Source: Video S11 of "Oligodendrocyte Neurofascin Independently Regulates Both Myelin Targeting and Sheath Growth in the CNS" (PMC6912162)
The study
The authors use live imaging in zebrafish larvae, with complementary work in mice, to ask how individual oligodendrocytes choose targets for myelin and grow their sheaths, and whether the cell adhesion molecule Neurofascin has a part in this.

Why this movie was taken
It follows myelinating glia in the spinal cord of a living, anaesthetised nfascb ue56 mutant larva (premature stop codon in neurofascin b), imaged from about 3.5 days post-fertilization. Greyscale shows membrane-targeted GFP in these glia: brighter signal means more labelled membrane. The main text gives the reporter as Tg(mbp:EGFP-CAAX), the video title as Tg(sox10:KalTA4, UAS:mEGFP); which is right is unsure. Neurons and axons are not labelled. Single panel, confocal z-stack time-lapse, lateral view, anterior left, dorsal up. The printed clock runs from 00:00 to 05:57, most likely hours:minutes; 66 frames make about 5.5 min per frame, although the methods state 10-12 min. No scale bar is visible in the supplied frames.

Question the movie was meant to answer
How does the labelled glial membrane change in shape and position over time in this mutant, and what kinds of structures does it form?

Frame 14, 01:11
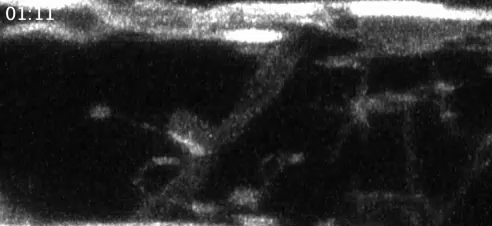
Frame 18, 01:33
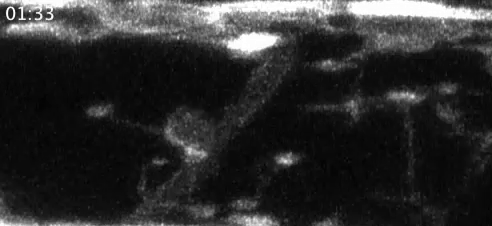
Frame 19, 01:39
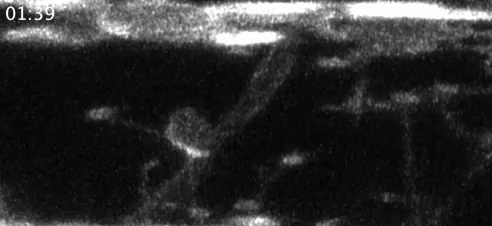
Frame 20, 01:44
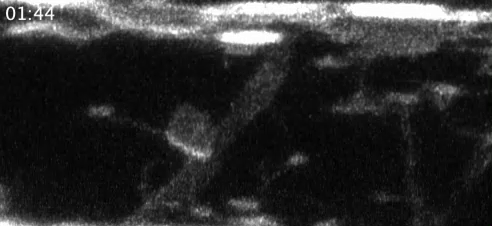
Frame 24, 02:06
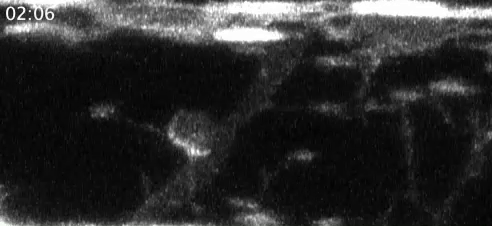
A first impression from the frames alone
The cup starts as a straight ridge in line with an existing strand, then bends round the body. Seen: a bright spot at the body's ventral face at 01:00 is a nearly straight oblique ridge by 01:11. The ridge roughly continues the line of the thin strand from the anterior patch. By 01:39-02:06 it is a curved crescent following the body. The dim filled profile was present for about an hour before. Inference: a thin sheet may cover the soma first and a process already running along a neurite may then thicken on it, so soma wrapping could begin like a sheath and be diverted onto the cell body. The notes describe the ridge and the cup but not this alignment or order. A fold on a labelled soma is still possible.

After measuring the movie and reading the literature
Bright border settles after sheet covers cell
In one mutant fish, a thin glial sheet covers a cell body first and a bright edge, at first nearly straight, then settles along one side and lengthens into a cup, but the edge does not clearly grow out of the neighbouring strand.

What could not be tested comes first. There is no neuronal label and no z-stack, so I cannot say what the strand is, or whether the bright ridge is thick membrane, a fold or a sheet seen edge-on. Automated timing of sheet against border in the two comparison movies failed twice; those comparisons are by eye.

This is the paper's example of a neurofascin b mutant glial cell coating a cell body; Fig 6L-L' shows the same field at 0 and 6 h. The first reader proposed that the cup begins as a straight ridge in line with a strand, like an axonal sheath diverted onto the soma.

In this one event, a dim profile fills in during the first 25 minutes and then mostly holds steady. The border is bright in frames 3-4, dims by frames 7-8, then rises to a lasting high level by frames 17-30. In frames 10-16 it is nearly straight, and it curves from frame 17. A fixed 34-pixel segment also bends, though a 28-pixel one is inconsistent. Saturation, repeated frames and drift do not explain this.

The strand link is weak. The strand line reaches the ridge tip in frames 12-16, but at 14-17 degrees, and the tip later climbs past it. Brightening starts at the ventral end, far from the strand, and the strand does not brighten. The ridge lies on the edge of a profile with a flat side; that this makes it straight is my inference.

Counting wraps seen forming, a dim profile precedes a lasting bright border in 3 of 3: this movie, S4 and S3. But a brief earlier border also occurs in 3 of 3, so a strict two-step order is not upheld. The cup persists in 2 of 3; S3 closes to a ring. In S3 a straight flank does line up with a strand, and there the strand is the glial cell's own stalk, which favours a glial rather than an axonal reading of alignment. S10 holds a static crescent and the control S5 shows a process that retracts.

The paper says almost all soma wraps arise when an exploratory process becomes a sheet-like protrusion, which covers the main sequence. Related papers report wrapped bodies and retraction, not this order. What is left is a detail of border shape and timing from one measured event. Sheet spreading with a later lasting border: 70%; diverted axonal sheath: 10%.

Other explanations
(1) Axonal-sheath programme along a neurite, diverted onto the soma: about 10%. For: strand and ridge tip meet in projection; ridge straight for about 30 min. Against: 14-17 deg mismatch, start from the far end, no strand brightening, tip later passing the strand line. Untested without a neuronal label.
(2) The strand is a glial process (stalk or branch to the anterior patch), not a neurite: about 55%, compatible with the best explanation. For: it joins patch and body early on; in S3 the wrap's straight lower flank is in line with the glial stalk. Against: the ventral end brightens first, so this strand need not be the supply. A ventral stalk is a possible parent, but the oblique band hides it.
(3) Labelled glial soma with a fold: about 10%. For: not excluded without a neuronal label. Against: interior signal appears during the movie and the authors call it a myelinated cell body.
(4) Focus, drift or display artefact as the whole effect: under 5%; edge-on geometry of a real sheet is not excluded.

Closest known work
Nearest: PMC6912162 (opened, source): same process-to-sheet-to-wrap route, Fig 5D and Video S4. Left as new: only the order and shape of the bright border, measured in one event. PMC5912901 (opened, passages): kif1bp mutants wrap cell bodies, shown with a neuronal reporter and EM, at the same time as sheaths form; no border sequence in passages read. PMC6805957 (opened, passages): wrapping in cntn1b, caspr and nfascb mutants, time-lapse of retraction, one or more membrane layers by EM; no initiation sequence in passages read. PMC9929266 (opened, passages): circular profiles around neuron bodies after domoic acid; no initiation sequence in passages read.

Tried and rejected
Strand-ridge collinearity: rejected, 14-17 deg. Growth from the strand end: rejected, apex first. Clean sheet-then-rim delay: not upheld; early border in frames 2-4 and brief borders in S4 and S3. Bending as pure lengthening: mostly rejected with the 34-px segment, but the 28-px one is inconsistent. Automated S4/S3 rim timing: failed twice. Ventral stalk as parent: undecided. Earlier statement that no other movie had a strand-aligned straight border: corrected after S3 was enlarged.

